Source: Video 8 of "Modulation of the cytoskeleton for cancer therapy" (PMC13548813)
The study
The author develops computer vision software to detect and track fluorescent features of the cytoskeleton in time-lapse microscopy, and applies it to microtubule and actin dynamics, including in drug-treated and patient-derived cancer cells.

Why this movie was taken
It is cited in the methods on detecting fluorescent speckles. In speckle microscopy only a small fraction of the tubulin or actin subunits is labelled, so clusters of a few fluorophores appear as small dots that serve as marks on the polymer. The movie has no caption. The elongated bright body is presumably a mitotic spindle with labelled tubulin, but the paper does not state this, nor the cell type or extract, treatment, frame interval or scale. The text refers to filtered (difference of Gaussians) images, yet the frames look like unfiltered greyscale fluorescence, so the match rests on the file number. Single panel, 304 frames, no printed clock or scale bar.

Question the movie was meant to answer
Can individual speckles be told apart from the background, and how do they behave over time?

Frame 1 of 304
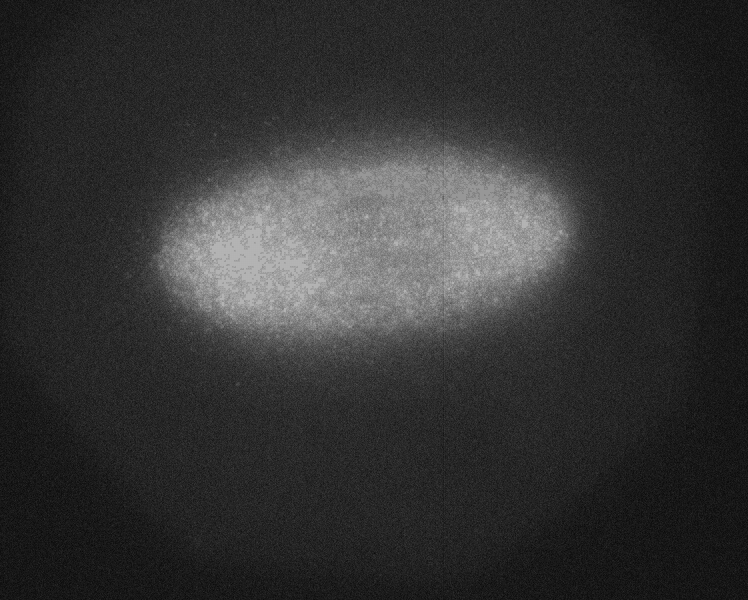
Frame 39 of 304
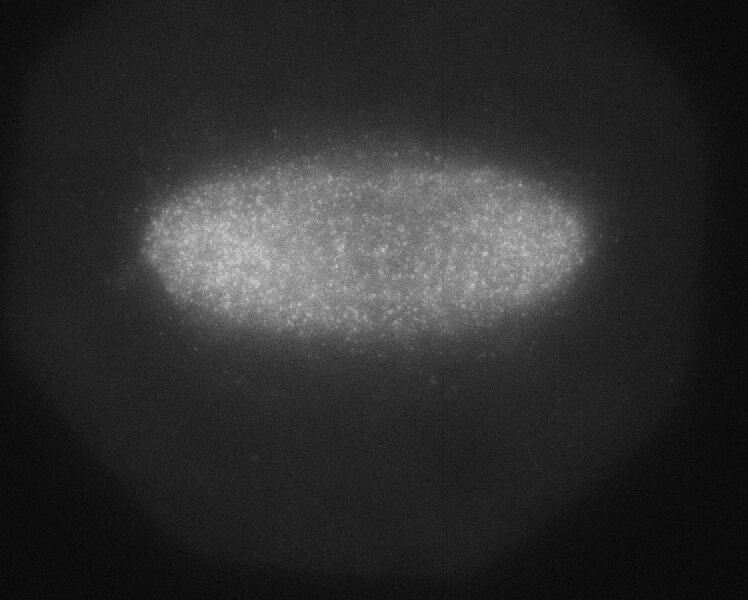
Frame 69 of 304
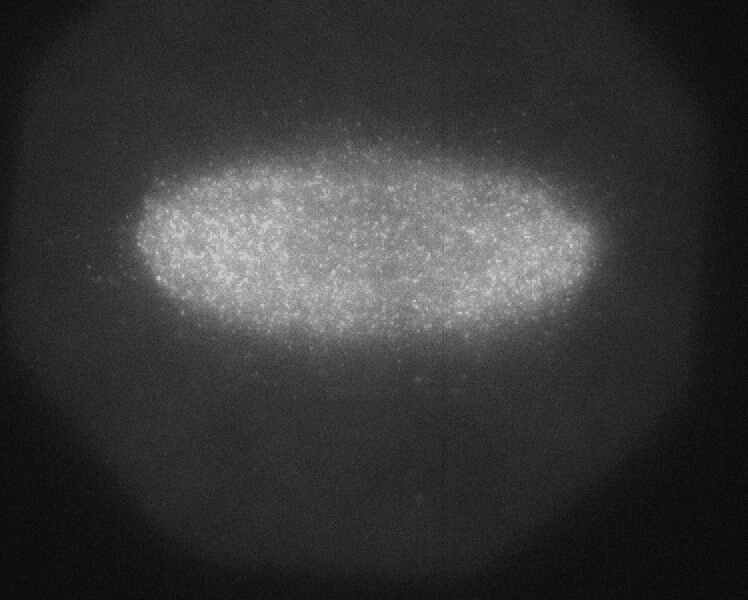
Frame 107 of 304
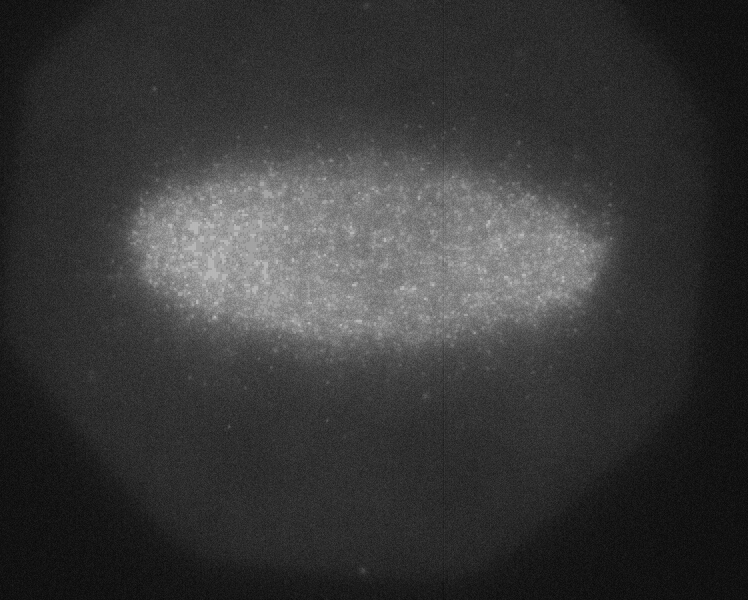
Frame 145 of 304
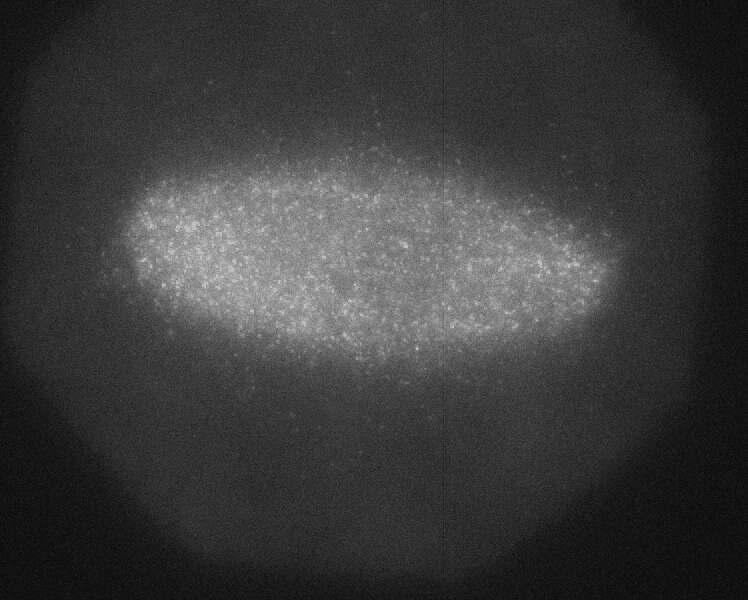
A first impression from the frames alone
Poleward flux stays constant while spindle elongation slows and stops. Seen and measured in the notes: speckles slide poleward by about 1% of spindle length per ten frames throughout. The poles recede at about two-thirds of that speed early, about 40% by 69-107, and hardly at all after 145. Sliding is therefore not what sets the change in length. Something that offsets it must increase, such as minus-end loss or slowing and clustering of microtubules near the poles. The approach to steady state tells more than steady state alone, because the two processes separate in time within one spindle. Flattening of a tilted spindle into the focal plane could explain part of the early lengthening.

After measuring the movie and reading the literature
Spindle stops lengthening while microtubules keep sliding
In one speckle-labelled spindle, microtubules kept sliding towards the poles at nearly the same average speed while the spindle lengthened by about a sixth and then stopped, so a fall in sliding does not account for the end of growth.

What could not be tested comes first: there is no depolymerase or motor inhibition and no z-stack, so the cause of the change is open. Only one spindle is measured well.

A metaphase-like spindle is a treadmill. Microtubules slide towards each pole while polymer is lost or held back there, and length depends on the difference. This movie catches one spindle lengthening and then stopping.

The observation holds in 1 of 1 well-measured spindle. Half-maximum length rises from about 410 to 480 pixels by frames 181-196, then is flat or falls slightly; four tip definitions agree on that course, although the lowest-threshold contour creeps up a few pixels more. Speckle correlation in a frame following the spindle shows two opposed streams. Their mean speed is 0.50 px/frame, spread 0.03 over twelve windows, no net trend, late over early 0.998, while pole recession falls from 0.27 to zero. Injected speed changes were recovered. Against a strict reading of "constant", flux dips 12% in the middle and recovers, and each half alone varies more than the mean. The first reader's ratios need correcting: about half of flux speed to frame 104, a third or less to 179, then nil.

Geometry was the serious worry. A tilted spindle lying down would raise apparent flux by 17%; it does not rise. A uniform stretch would add 31% to early flux and vanish later; late flux equals early flux, though the middle dip is about 40% of that size, so partial stretch is not excluded. The spindle also widens and drifts.

Followed from each tip, speckles nearest the tip slow from about tip speed to near zero and those 30 pixels inside from 0.40 to about 0.24-0.31, with no steady fall from 130 pixels inward. Slowing at a stopped pole is partly expected by kinematics, and the last at-tip values are on the fit boundary. This fits the reader's view that an offset near the poles grows, but cannot separate minus-end loss, clustering and local nucleation.

Video 6, a second spindle, lengthens a few percent and stops with flux near 3 px/frame, rising or falling in its last third by lag and half: a weak repeat. Video 9 is the same spindle inside a fixed mask that hides lengthening.

The source text and videos do not report the comparison; no figure or supplement files were available. The nearest opened paper is a 2025 model in which depolymerisation rises with length to equal sliding; Drosophila work describes the same balance. Older frog-extract papers could not be read. What is left is a measured time course in one spindle.

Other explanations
1. Mechanical flattening or stretch (about 0.18 as a contributor). For: half-maximum width rises from about 171 to 196 px, area by 23%, and the spindle drifts 70 px; the 12% early-to-middle flux dip (0.07 px/frame) is about 40% of what a pure uniform stretch would give. Against: uniform stretch at the early strain (0.0012 per frame) should add 0.16 px/frame, 31% of flux, early and not late; late flux returns to the early value. Thinning that merely gives room to grow is not excluded. 
2. Tilted spindle lying down into focus (about 0.08). For: early frames are blurrier. Against: a 17% gain in length by tilt predicts a 17% rise in apparent flux; late/early is 0.998 and flux is lowest in the middle, when most lengthening is done. Survives only if true flux fell to compensate; no z-stack exists to test this. 
3. Threshold or bleaching artefact (about 0.05 for the main rise and stop). For: spindle-to-background contrast falls from about 9 to 3.7, and the 0.35-threshold contour creeps on. Against: four tip definitions agree on the rise and near stop. The late shrinkage could be this artefact. 
4. Flux falls with growth (about 0.05). For: the middle dip and the unequal halves. Against: flux recovers to 0.52-0.54 while the length does not grow; three lags agree that there is no downward trend.

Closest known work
NEAREST OPENED: PMC12478053, a metaphase model in which minus-end depolymerisation rises with microtubule length until it equals sliding, so the spindle reaches a steady length. Same: the logic. Differs: it is simulation, in its model sliding itself may adjust, and it cites data in which flux and length correlate across conditions. Left as new here: a measured time course in one spindle. 
PMC3080273 (opened): Drosophila embryo and S2 spindles; steady length is sliding balanced by depolymerisation at poles, and anaphase B elongation goes with suppressed flux. Same: pole motion is sliding minus loss. Differs: runs from steady to elongating, with a change in speckle flux. 
PMC5814149 (passages opened): Xenopus extract spindle size set by nucleation, with continuous poleward flux; no joint flux/length series in the passages read. 
PMC3576809 (search result only): kif2a sets spindle length in Xenopus embryo extracts. 
From memory, unread: Mitchison 2005 (the identifier tried, PMC1142448, is not in the collection), Mitchison 2004, Burbank 2007, Yang 2008 on slower flux near poles. These may already cover the finding.

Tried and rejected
Tilt (predicts a 17% flux rise; not seen). Pure uniform stretch (predicts 31% excess early flux over late; late equals early, but a 12% middle dip leaves room for a partial contribution). Single-half flux as evidence (left and right vary oppositely, probably with centroid drift). Equatorial rightward peaks (noisy, 0.25-0.96). 0.65-threshold length after frame 225. Videos 9 and 11 as repeats (same spindle). Integrated brightness as polymer mass (bleaching and frame scaling). At-tip speeds in the last two windows (on the fit boundary).

